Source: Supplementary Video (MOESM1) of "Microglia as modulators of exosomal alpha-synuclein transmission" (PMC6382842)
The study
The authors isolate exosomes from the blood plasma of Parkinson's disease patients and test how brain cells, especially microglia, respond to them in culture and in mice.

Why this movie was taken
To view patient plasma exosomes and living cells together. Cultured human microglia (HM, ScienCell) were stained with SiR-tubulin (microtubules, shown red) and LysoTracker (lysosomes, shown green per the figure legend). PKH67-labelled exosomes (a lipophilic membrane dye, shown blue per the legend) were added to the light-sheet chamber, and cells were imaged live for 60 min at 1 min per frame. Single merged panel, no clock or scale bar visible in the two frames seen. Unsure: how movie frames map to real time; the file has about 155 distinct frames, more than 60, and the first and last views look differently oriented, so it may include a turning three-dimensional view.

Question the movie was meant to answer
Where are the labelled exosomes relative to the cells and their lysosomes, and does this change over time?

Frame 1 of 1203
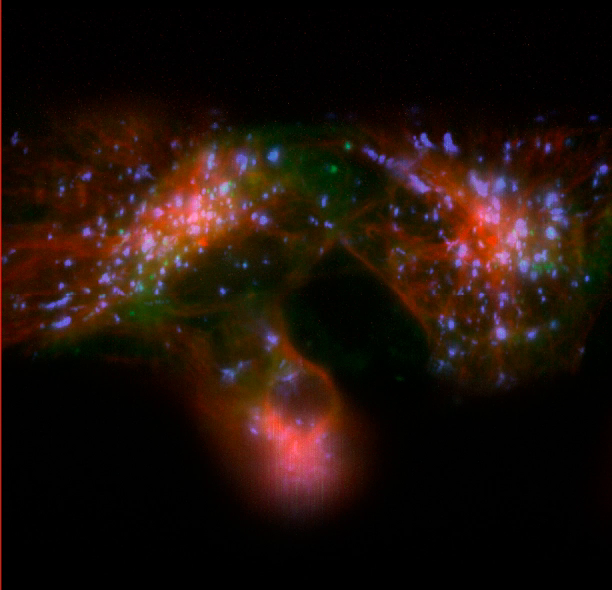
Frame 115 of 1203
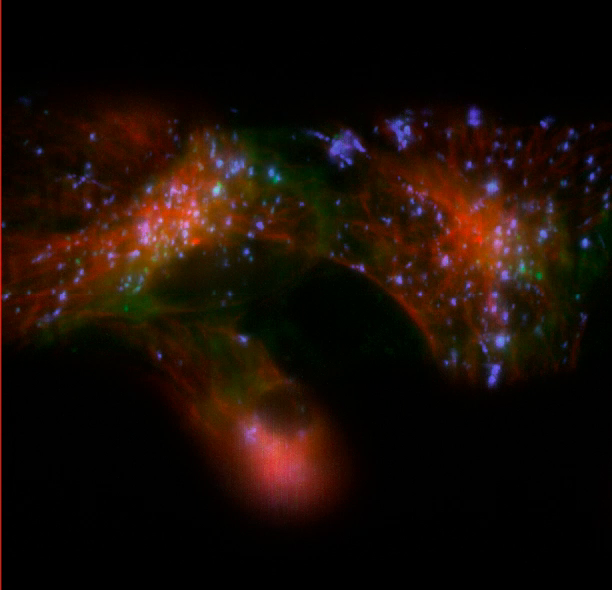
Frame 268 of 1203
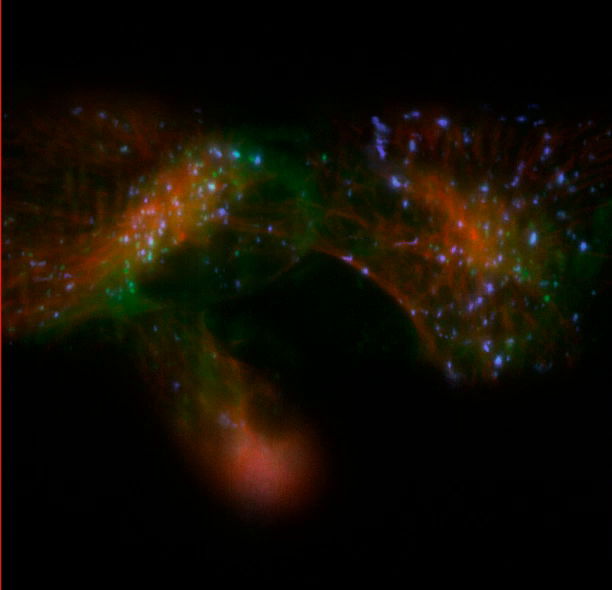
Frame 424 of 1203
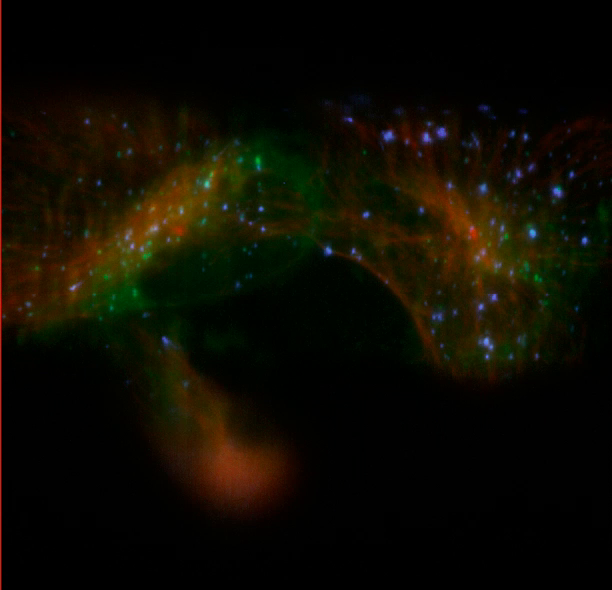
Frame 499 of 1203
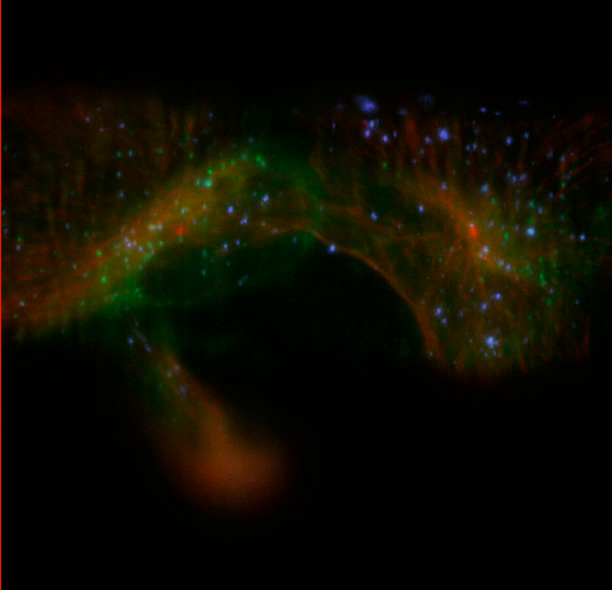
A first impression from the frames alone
Cargo and lysosomes slow together over the hour while the microtubule layout persists. Frames (measured in the notes): about three in ten of the brightest PKH67 puncta keep their place over a minute at the start and about seven in ten at the end. LysoTracker puncta also settle, although that signal hardly fades, so loss of dim moving spots is a weaker explanation for that channel. Knowledge: SiR-tubulin is a taxane derivative, and strong illumination can impair transport. Inference: motors, tracks or tethering may have changed through light, probe, cargo maturation or an exosome response. The movie cannot separate these.

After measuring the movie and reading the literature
Exosome-dye vesicles stop moving in two cells
In two of the three human microglia in one hour-long movie, vesicles carrying the exosome dye go from mostly shifting between one-minute frames to mostly staying put, even after allowing for fading; the cause is untested, and damage from light or dyes is only the likeliest guess.

What cannot be tested comes first: there is no low-light, probe-free, exosome-free or control-donor movie, so the cause of this slowing is open. There is one movie with three cells, and the slowing is clear in two of them.

In both spread microglia, vesicles carrying the exosome dye settle down. The series holds 60 one-minute time points before it restarts. After correction for chance and drift, the share of bright blue puncta found in the same place a minute later rises from 0.26 to 0.63 in the left cell and from 0.26 to 0.69 in the right. Fading does not produce this: dimmed early frames stay low, and puncta of equal brightness or well apart slow as well. Crowding does not hide still spots, since planted ones are found again in 97-99% of cases once detected. With a threshold that follows the fading, static puncta rise from 52 to 132 per frame while mobile ones fall from 188 to 83.

Several results narrow the claim. The raised third cell shows no slowing (0.25 to 0.27), although its puncta are few and blurred. Displayed green contains about a third of the blue. Where blue is absent, LysoTracker puncta slow gradually in the left cell (0.23 to 0.48), but in the right cell only between the first and second ten minutes, with no trend afterwards. So cargo and lysosomes do not clearly slow together. The microtubule layout also changes more early and becomes steadier later in both spread cells, which brightness loss does not explain.

Imaging stress from repeated light in dye-loaded cells, perhaps with 2 uM taxane-type tubulin probe, remains my first choice at about even odds. The steadier microtubules and the slowing in all radial zones favour it; the third cell and the right cell's lysosomes count against it. Exosome compartments maturing into a slow stage, as described for vesicles in endothelial cells (PMC9982592), is the next candidate and gains from blue slowing more than blue-free green. An alpha-synuclein effect on lysosome movement is known in neurons (PMC9118757) but nothing here points to it specifically.

The parts of the paper read report uptake and accumulation near lysosomes, with one still image in Fig. 4c, and not this change. Blue is already dense in frame 1 and only declines, so the movie does not show net uptake. Late frames should not be taken as normal trafficking without a low-light repeat.

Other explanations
1. Cargo maturation: exosome compartments reach a slow, lysosomal, confined stage. For: slow-fast-slow transport in PMC9982592; blue slows more strongly and steadily than blue-free green, especially in the right cell; inner zones always slowest. Against: outer zones slow too, left-cell blue-free lysosomes slow, microtubules steady. About 20%.
2. Medium change, cooling or pH drift. Not measured; cells washed in DMEM. The flat third cell counts against it as against light. About 12%.
3. Response to PD exosomes or alpha-synuclein. For: PMC9118757, about 40% fewer moving lysosomes with alpha-syn fibrils in neurons. Against: no comparison cells; blue-free lysosomes slow clearly in only 1 of 2 spread cells. About 7%.
4. Measurement only (fading, crowding, drift, crosstalk). Against, for blue: checks. About 4% for blue; for green-only a partial artefact from residual crosstalk and few, dim spots is quite possible, about 30%.
The remaining 7% is other or mixed causes.
Identity caveat: blue is dense in frame 1 and mean blue only falls, so net uptake is not visible; mislabelled channels or free lipophilic dye are not excluded.

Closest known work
Nearest: PMC9982592 (opened by passages): labelled small EVs in endothelial cells; slow-fast-slow transport ending in confined perinuclear motion with lysosomes. Same: EV cargo ends slow. Different: staged per vesicle. Left as new here: the slowing in two microglia occurs in all radial zones, with steadier microtubules.
PMC9118757 (opened by passages): alpha-syn and amyloid assemblies lower the moving fraction of lysosomes/endosomes in neurons. Same direction; treated-versus-control in neurons with fibrils.
PMC11069054 (opened by passages): PD plasma exosomes impair lysosomal acidification in BV2; no motility found in passages read.
PMC12701065 (opened by passages): tubulin labels often perturb function; SiR-CTX toxicity threshold 62.5 nM at 24 h. Different endpoint and duration.
PMC11503488 (opened by passages): rhodamine dye phototoxicity, including discussion of SiR probes; no vesicle slowing in passages read.
Not opened, search abstract only: PMC8718804 (blue light alters whole-cell motility); PMC5699187 (confounders of PKH67 uptake studies).

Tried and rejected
My first report called the slowing cell-wide and did not test the third cell; per-cell tests do not support that for all cells or for all lysosomes, and I lowered light/probe from 65% to 50%. Rejected as full explanations for blue: dim-spot loss, crowding (isolated puncta; planted spots), drift, repeated frames. Rejected: perinuclear arrival alone, because outer zones slow. Rejected: microtubule steadying as a brightness effect. The raw LysoTracker trend was weakened by crosstalk. The first injection control detected only 15 of 60 spots early and was replaced. Speeds are not quoted: tracks are lost too quickly at one-minute spacing (survival 0.12 after two steps). Searches found no direct match for light-induced vesicle arrest.

